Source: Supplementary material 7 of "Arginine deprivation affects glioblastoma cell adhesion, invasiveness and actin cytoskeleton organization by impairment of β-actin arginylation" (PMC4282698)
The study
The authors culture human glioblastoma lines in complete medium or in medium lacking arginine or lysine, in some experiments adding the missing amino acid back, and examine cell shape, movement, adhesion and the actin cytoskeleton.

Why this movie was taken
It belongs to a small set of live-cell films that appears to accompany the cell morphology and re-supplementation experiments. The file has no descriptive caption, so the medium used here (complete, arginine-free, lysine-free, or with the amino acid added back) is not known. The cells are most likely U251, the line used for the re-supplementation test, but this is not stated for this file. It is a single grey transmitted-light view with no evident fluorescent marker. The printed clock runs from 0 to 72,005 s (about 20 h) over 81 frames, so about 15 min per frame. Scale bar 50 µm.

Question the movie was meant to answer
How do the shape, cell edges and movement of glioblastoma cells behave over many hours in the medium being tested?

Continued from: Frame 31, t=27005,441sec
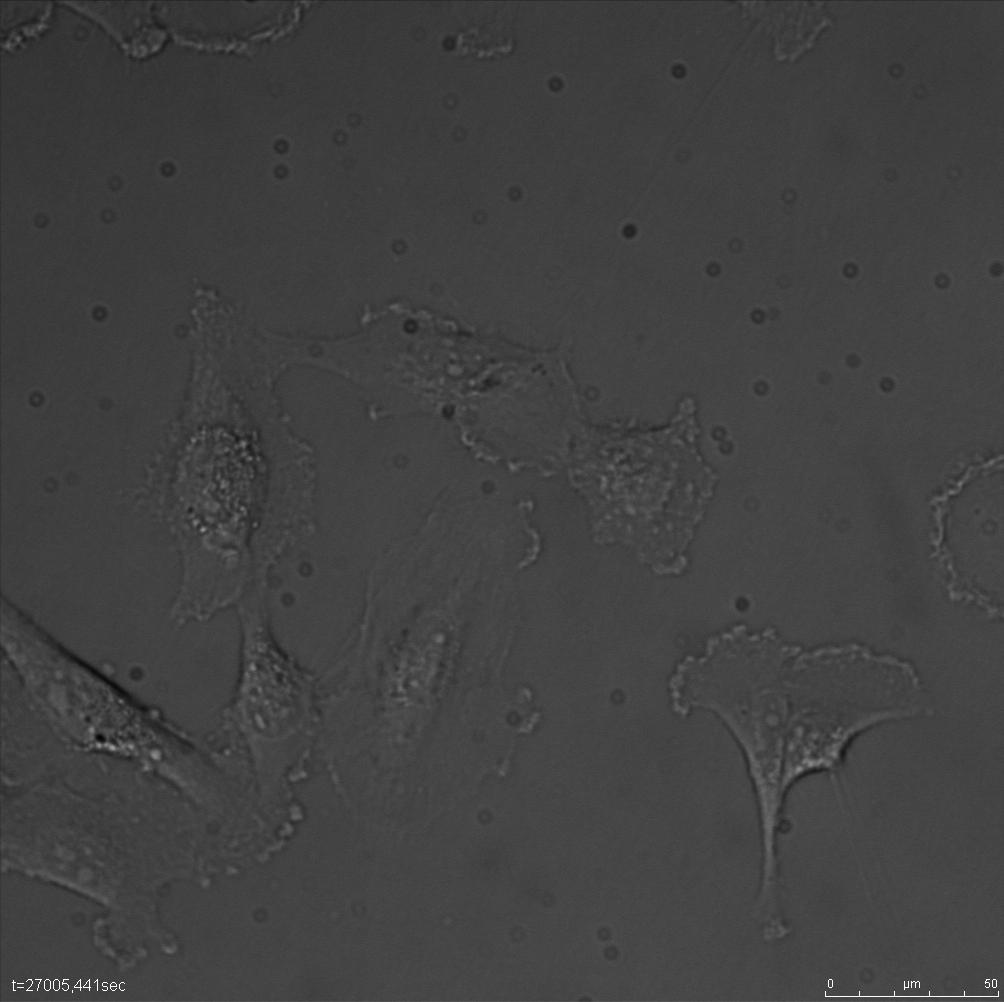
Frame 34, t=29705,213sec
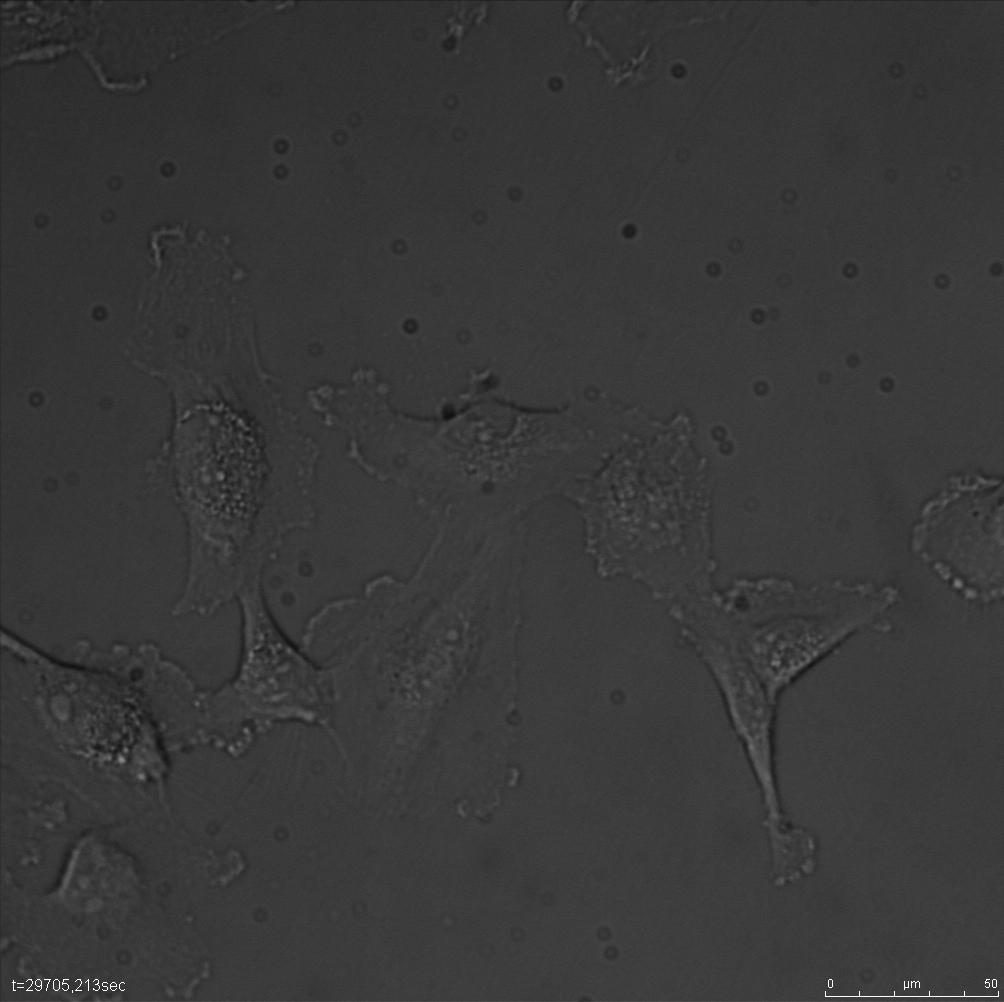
The cells keep trading tension for protrusion, and more of them now touch. The left-margin spindle cell shows this best: small protrusions break through its taut flank and widen into a lamella, while its long arm withdraws toward the body. Its teardrop neighbour first pushes a ruffled sheet downward, then withdraws it within 15 minutes, leaving straight retraction fibres and spreading toward the spindle cell. Local myosin contraction beside fresh actin assembly could explain both.

The cell above the triangular one tightens its upper edge again, and its body shifts roughly 18 µm downward. After its thin strand to the granular cell disappears, a ruffled lamella occupies that side, so loss of anchorage may permit protrusion. The lower-right pair advances about 13 µm to meet the triangular cell. Its anchored tail gives way only in the last step, shortening about 20 µm, yet its tip ruffles. The touching cells stay together, so contact does not reliably repel them. The right-margin lamella advances, withdraws and partly returns, showing protrusion without steady travel.

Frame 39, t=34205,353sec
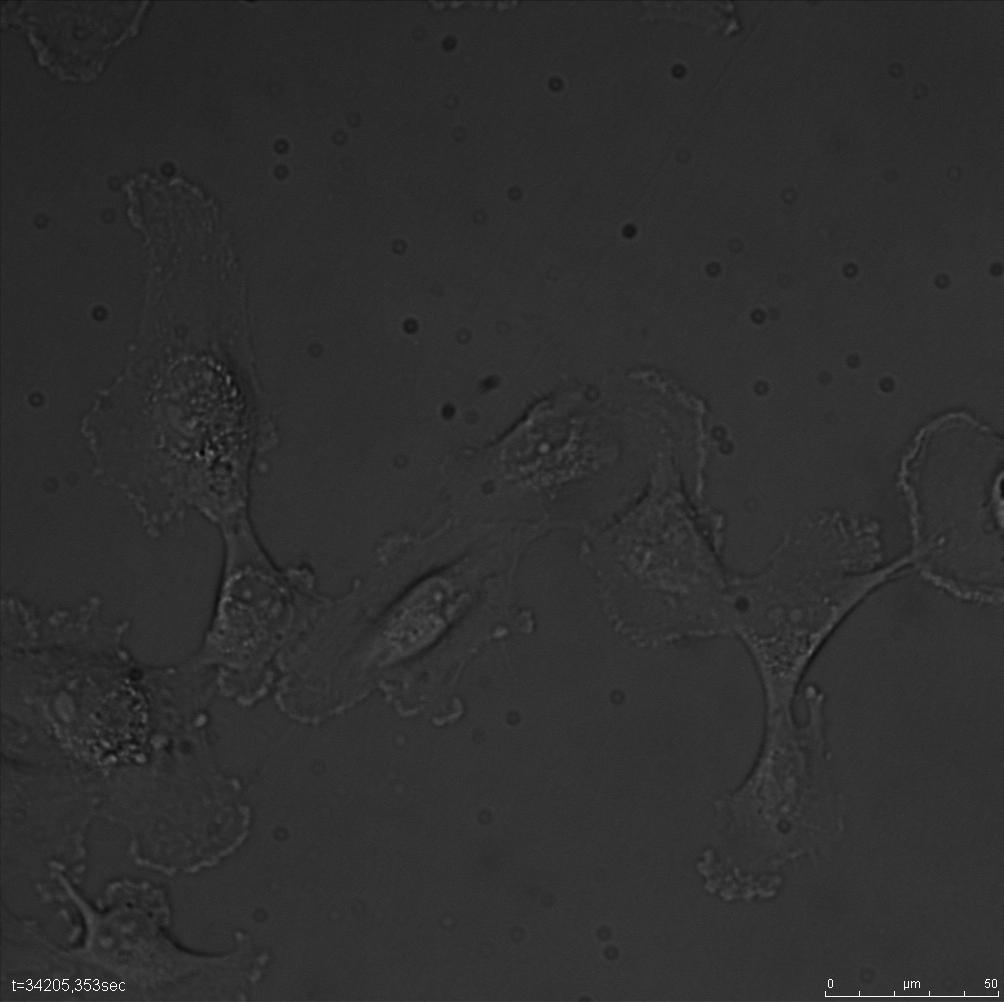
The cells still reverse direction, and here a trailing tail becomes a front. In the lower-right pair, the tail whose tip had begun ruffling fills with cytoplasm within 15 minutes. That cell's body then moves roughly 25-30 µm into it and spreads a ruffled fan, leaving a neck to its partner. Renewed actin assembly and adhesion at the old rear, with myosin pulling the body after it, would explain this. The partner stretches a taut arm to the right-margin cell, whose lamella withdraws and returns.

The left-margin cell's taut upper edge breaks into ruffles while it drives a lamella downward over about an hour, after the lowest-left cell contracts and shifts away; freed substrate may have helped. The broad flat cell beside the teardrop cell withdraws its long lower sheet, thickens around its nucleus and re-protrudes nearby, as before without division. The cell above the triangular one sends a fan past its neighbour, apparently overlapping it, while the triangular cell tightens: contact does not reliably stop protrusion.

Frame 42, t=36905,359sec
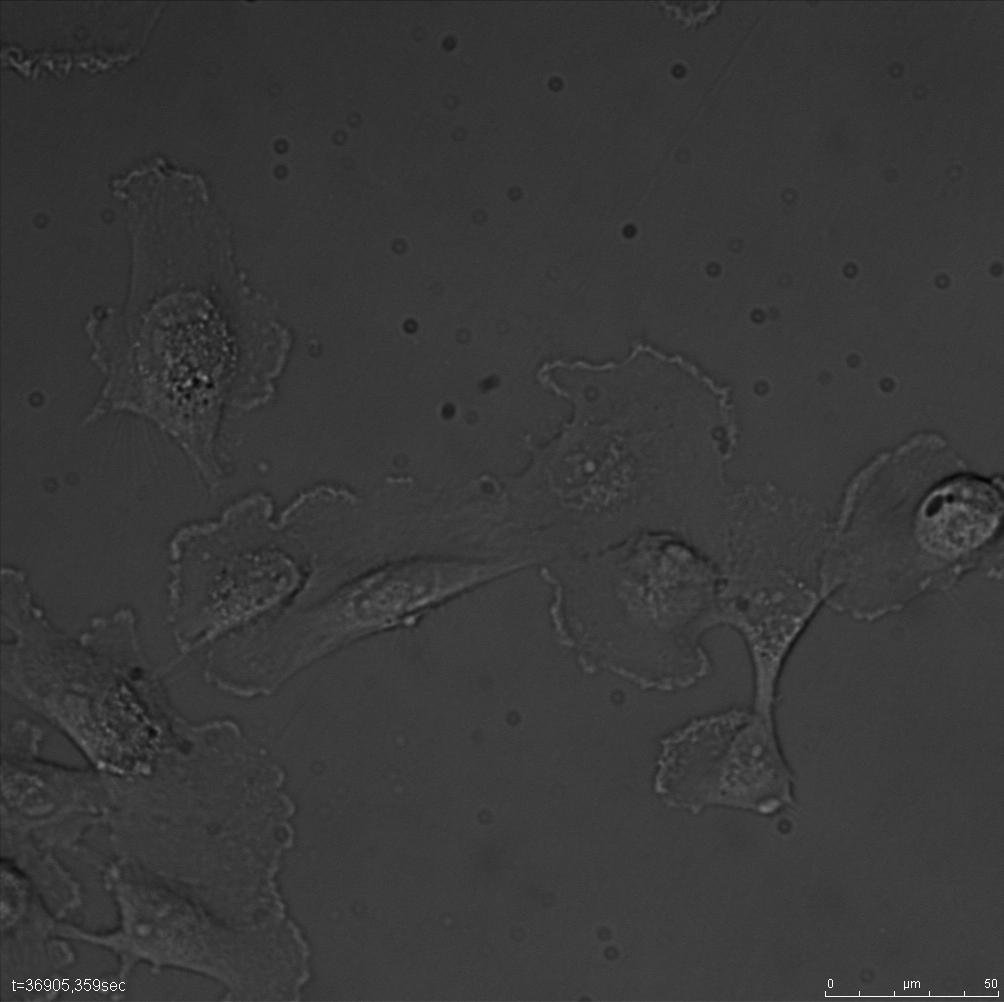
Tether release now frees both partners to move. The granular cell and the teardrop cell stay linked for 15 minutes, then part within one step, as expected if contraction outpaces adhesion. The granular body has moved nearly 20 µm away from its old partner by the end, trailing fine straight retraction fibres, while the teardrop cell ruffles where it had been held under tension, then widens a lamella there. Lower tension probably permits Rac-driven actin assembly.

In the lower-right pair, the tail-turned-front does not last. Its fan splits into two lobes; one collapses in the final step and the body recoils about 10 µm, with ruffling persisting on the other side. The thin neck to its partner holds. That partner's taut arm shortens by about 30 µm, and the right-margin cell, after another withdrawal, re-advances to meet it, carrying its thick, vacuolated body into view.

The broad flat cell loses its ruffled lower sheet and tightens into a spindle, while the triangular cell trades its wedge for a rounded lamella.

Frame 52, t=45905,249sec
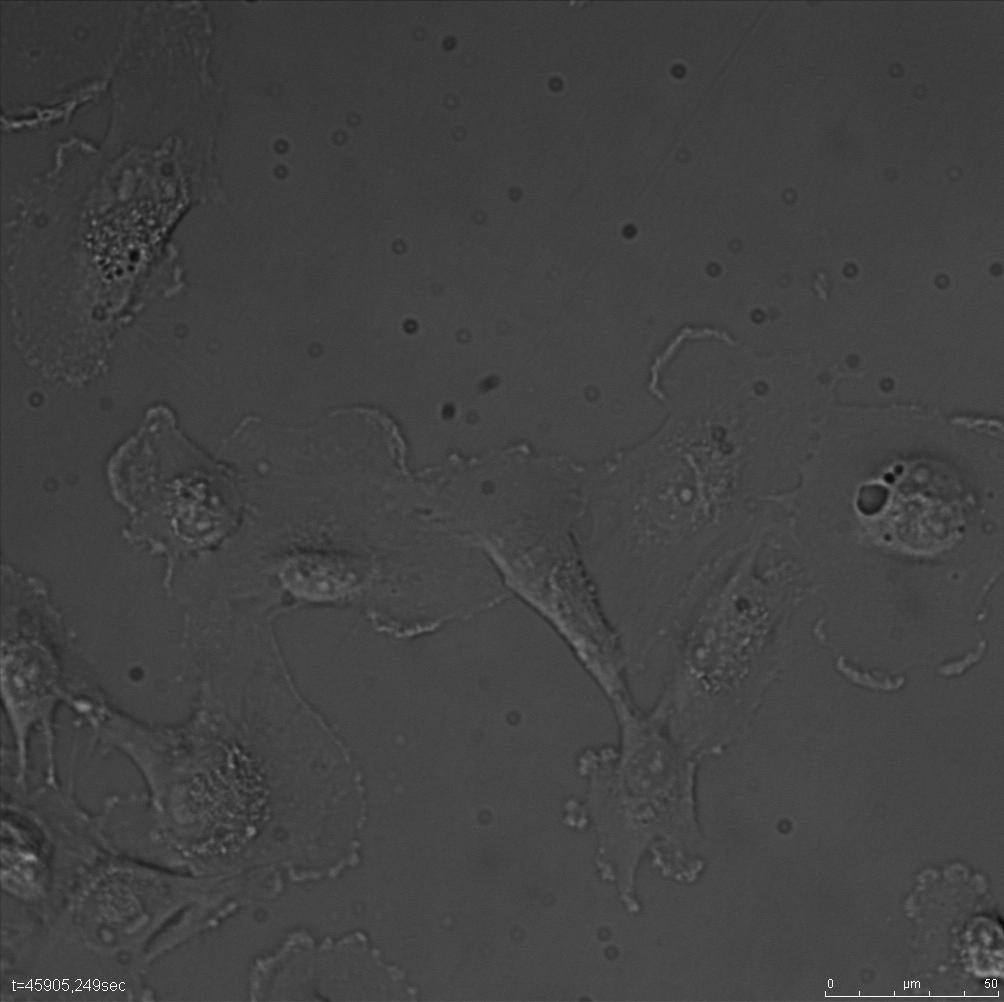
These cells still combine protrusion, contraction and release after almost 13 hours. The left-margin cell gives the clearest case of productive crawling: its granule-rich body moves roughly 35 µm into the thin sheet ahead of it, leaving a taut arm to the cell behind, so that sheet is its own lamella, although a neighbour's sheet lies against its lower edge. It also spreads until it meets the broad flat cell, which abandons its spindle shape within 30 minutes and regrows ruffled lamellae on both sides.

The right-margin cell cycles faster still. It rounds up at about 11 h, re-spreads into a nearly circular sheet within one 15-minute step, rounds up again in the next, and spreads broadly once more over about 30 minutes. It remains a single cell throughout, so reversible contraction fits better than division. Meanwhile its largest vacuole grows from about 30 to 65 µm² and smaller ones appear beside it, probably through fluid uptake or fusion.

The triangular cell exchanges its rounded lamella for a taut spindle reaching the lower cell of the right-hand pair. That cell's advancing tip later pulls back into clumped ruffles, probably because its adhesions failed under tension.

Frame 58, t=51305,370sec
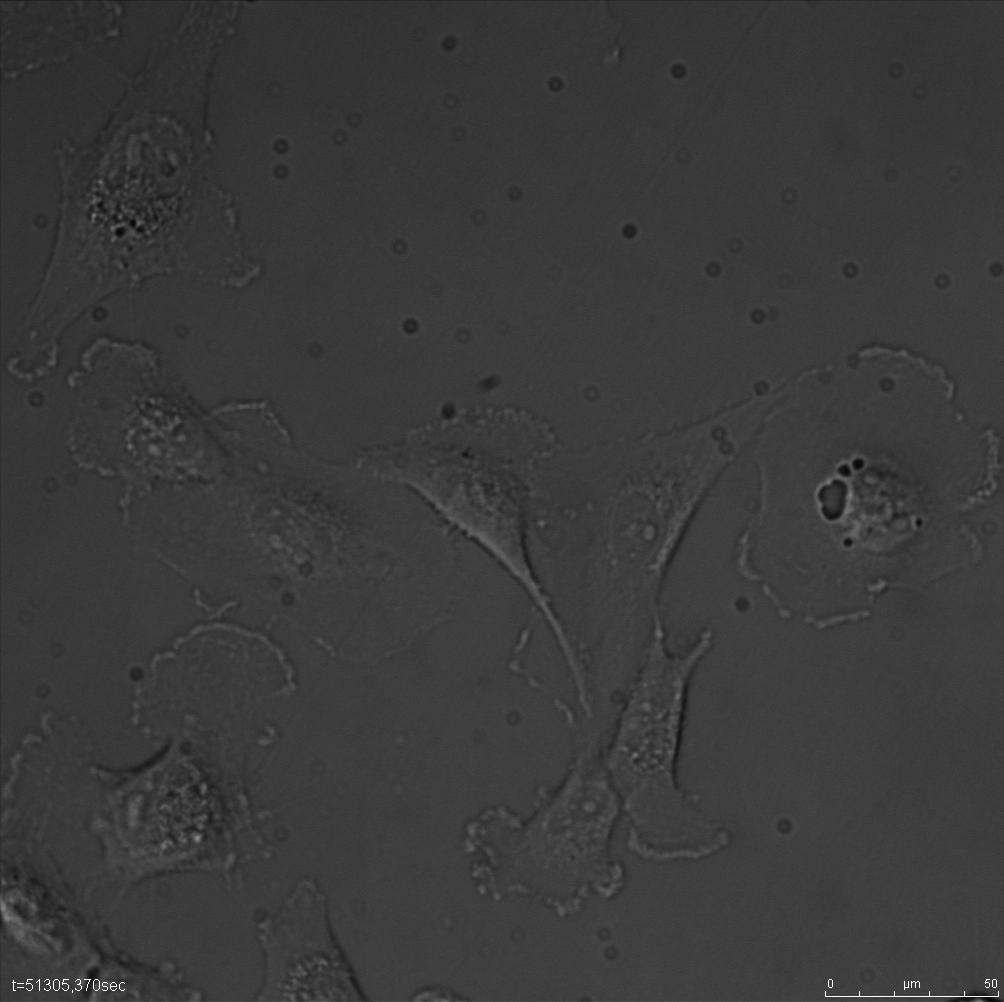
Tether loss again redirects these cells, and 14 hours in they still crawl. The granule-rich left-hand cell has its taut arm to the cell behind drawn into a thin strand within 30 minutes, then loses it in the next step; its thin link to the broad flat cell goes shortly after. At that formerly tense upper edge a small ruffle appears and grows over 45 minutes into a fan about 35 µm long, while the old side sheet collapses, leaving short straight fibres. Lower local tension probably permits Rac-driven, Arp2/3-type actin assembly, though part of the edge remains taut beside the fan.

The triangular cell's granular body moves roughly 35 µm across the substrate into its broad lamella as its rear is stretched into a long, thin tail, suggesting traction against a rear adhesion that is slow to release. The granular cell above the lower right-hand cell protrudes downward, then contracts into a taut spindle behind a ruffled fan. The vacuolated cell rebuilds its circular lamella without dividing.

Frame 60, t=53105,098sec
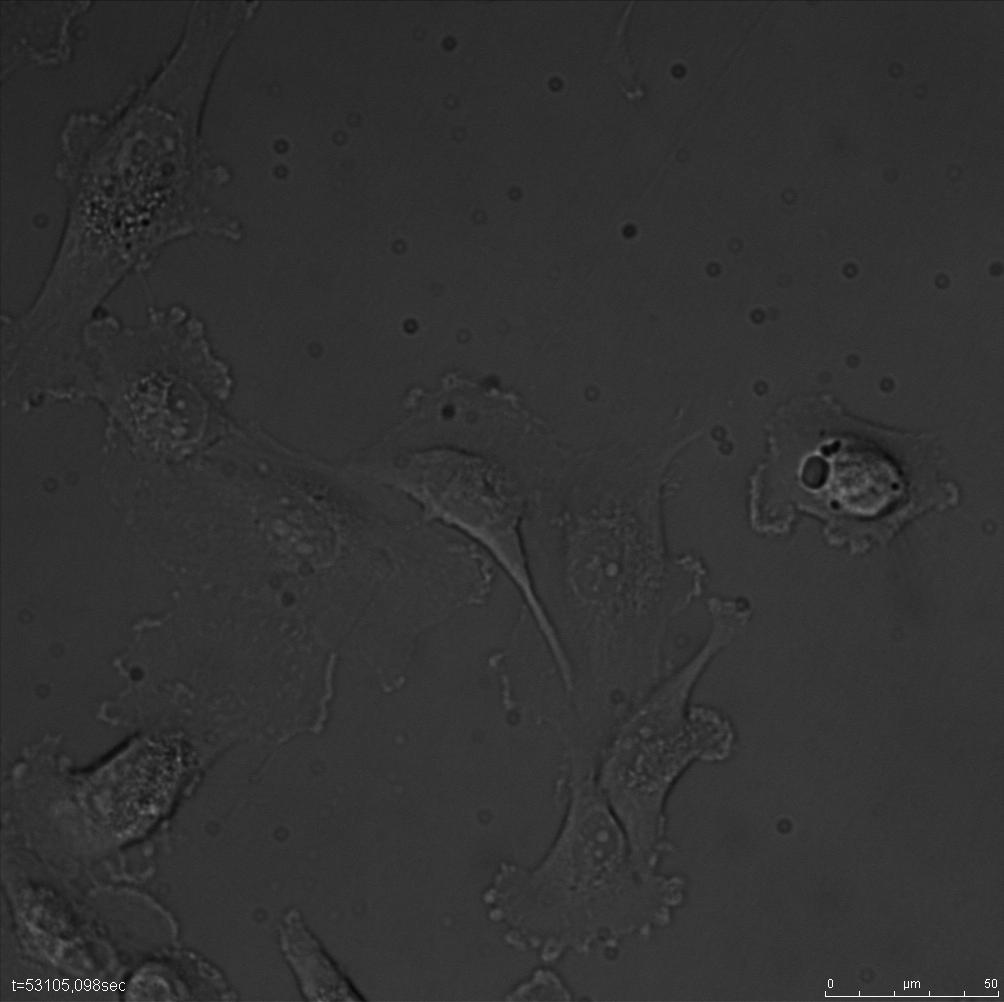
The vacuolated cell shows how quickly contraction can overtake adhesion. Its circular sheet first stretches into an elongated one with a straight, taut lower edge, then collapses within one 15-minute step to short ruffled lobes around a thicker body. Adhesion failure under rising myosin tension would explain this; no division is visible. Its neighbour's taut arm had already drawn back, so the collapse did not trigger that retraction. The neighbour's body shifts about 15 µm away from the lost contact, and ruffles form on its slackened flank, again fitting protrusion where tension falls.

The granular cell below first tightens its flank, then breaks through it with a rounded, ruffled lobe as its lower fan withdraws, suggesting local Rac activation in a contractile edge. Its touching partner instead widens its ruffled front. The granule-rich left-hand cell's new fan also persists, spreading about 12 µm sideways beside a still taut edge. The triangular cell's front advances modestly, but its thin tail remains extended, so rear release still lags.

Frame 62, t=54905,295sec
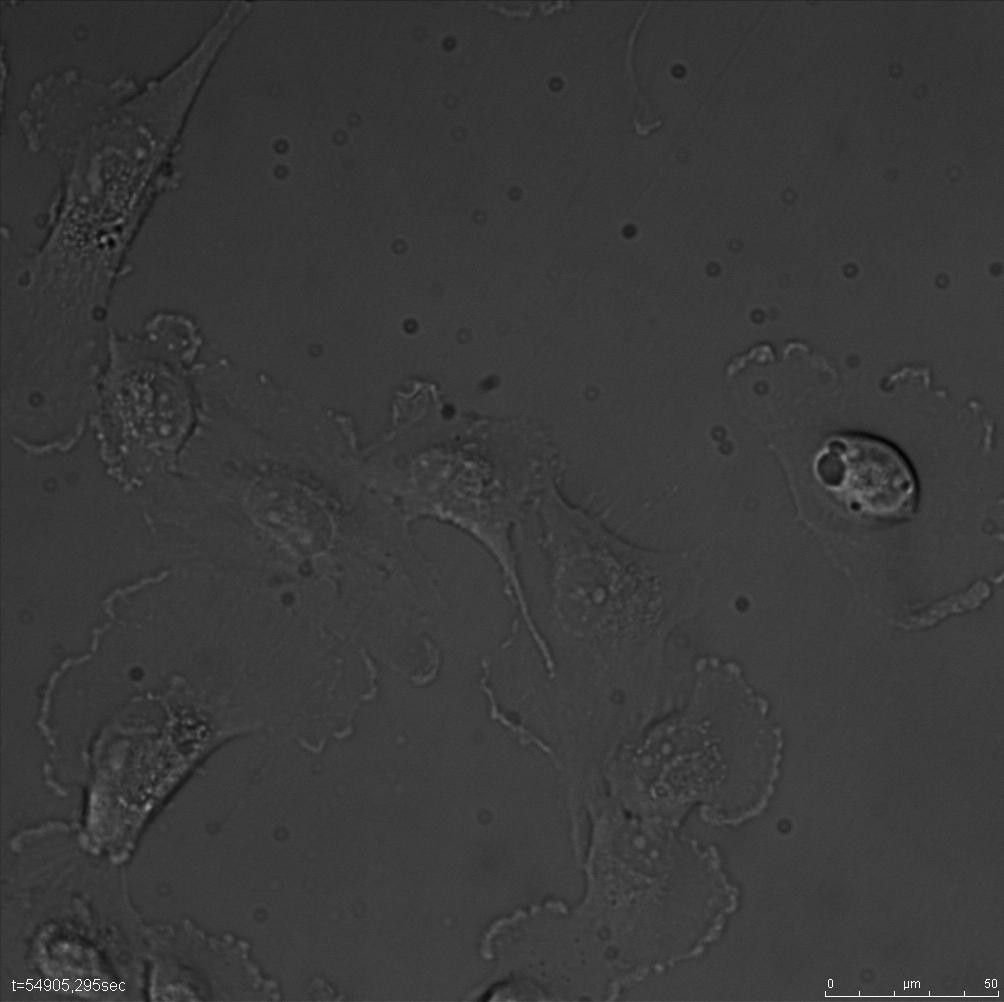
The vacuolated cell's collapse was reversible: it re-spreads in one 15-minute step into an oval, ruffle-rimmed sheet about 90 µm across, so actin assembly and adhesion recover quickly. The sheet comes up against the neighbour with the lost arm. In the next step both withdraw where they met, leaving smooth or concave taut edges and fine straight fibres on the neighbour's side, while the sheet extends the opposite way. Contact inhibition of locomotion could explain this, though other cells here stay touching.

The granular cell's small lobe now becomes its front, widening into a broad fan as the opposing arm lets go; its nucleus follows by about 12 µm. Its partner's nucleus moves similarly as its front swings the same way, perhaps coupled by their junction.

The granule-rich left-hand cell's taut upper edge finally gives way to the spreading fan, while its lower flank tightens, another reversal of contractility. The triangular cell's thin tail has begun to shorten, by roughly 8 µm.

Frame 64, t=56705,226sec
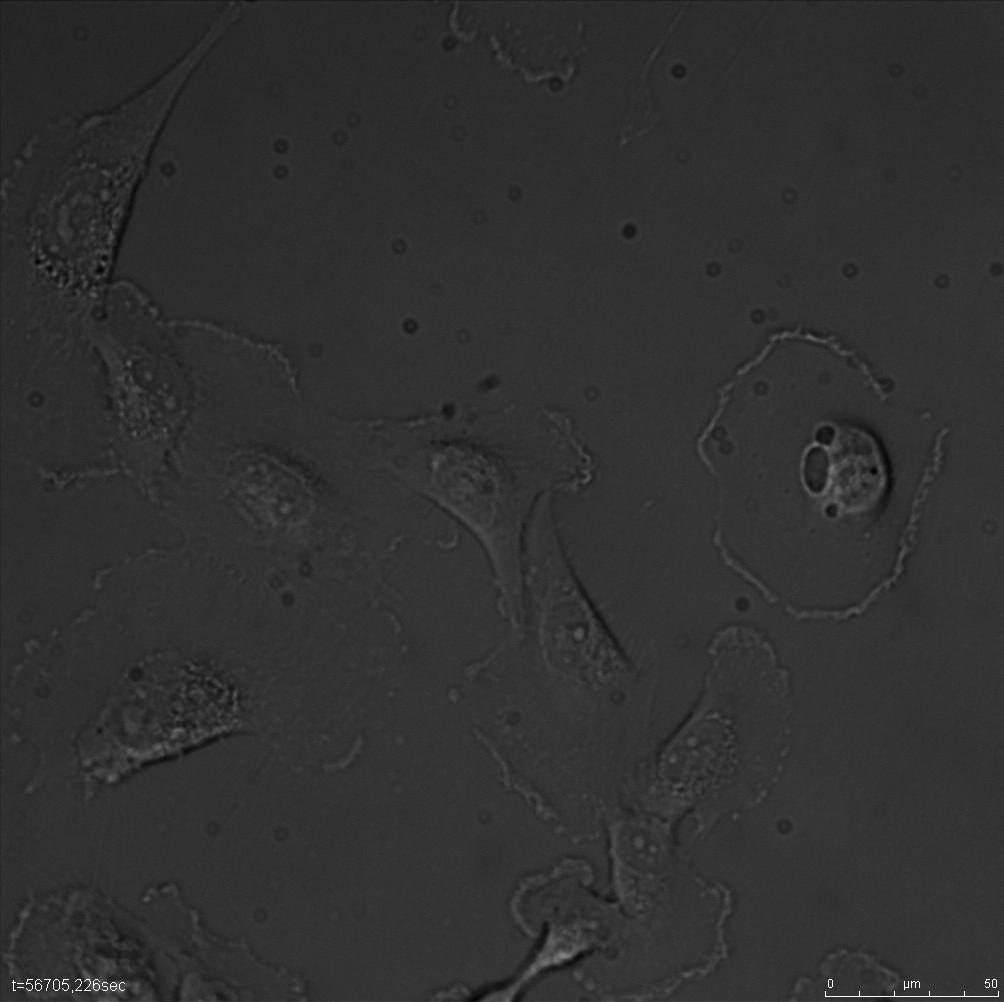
The vacuolated cell reverses its polarity again. Its far side and lower sheet pull in within 15 minutes while the taut flank facing its neighbour turns ruffled. By the next step the sheet regrows to about 70 by 85 µm, mostly on that flank and below, and the body shifts roughly 7 µm toward the neighbour. Any contact repulsion was therefore brief. The neighbour keeps tightening across an open gap into a taut spindle, its nucleus moving about 12 µm away, so sustained myosin contraction fits better than contact alone.

Rear release now catches up in the triangular cell: its thin tail shortens by nearly 20 µm and thickens, while a new ruffled front replaces the upper ruffles, beside the neighbour's receding tip. The granule-rich left-hand cell likewise draws its rear in by about 25 µm and shifts its body into its fan, converting protrusion into travel. At the lower margin, a thick spindle-bodied cell crawls into view behind a ruffled fan as the pair's lower member narrows.

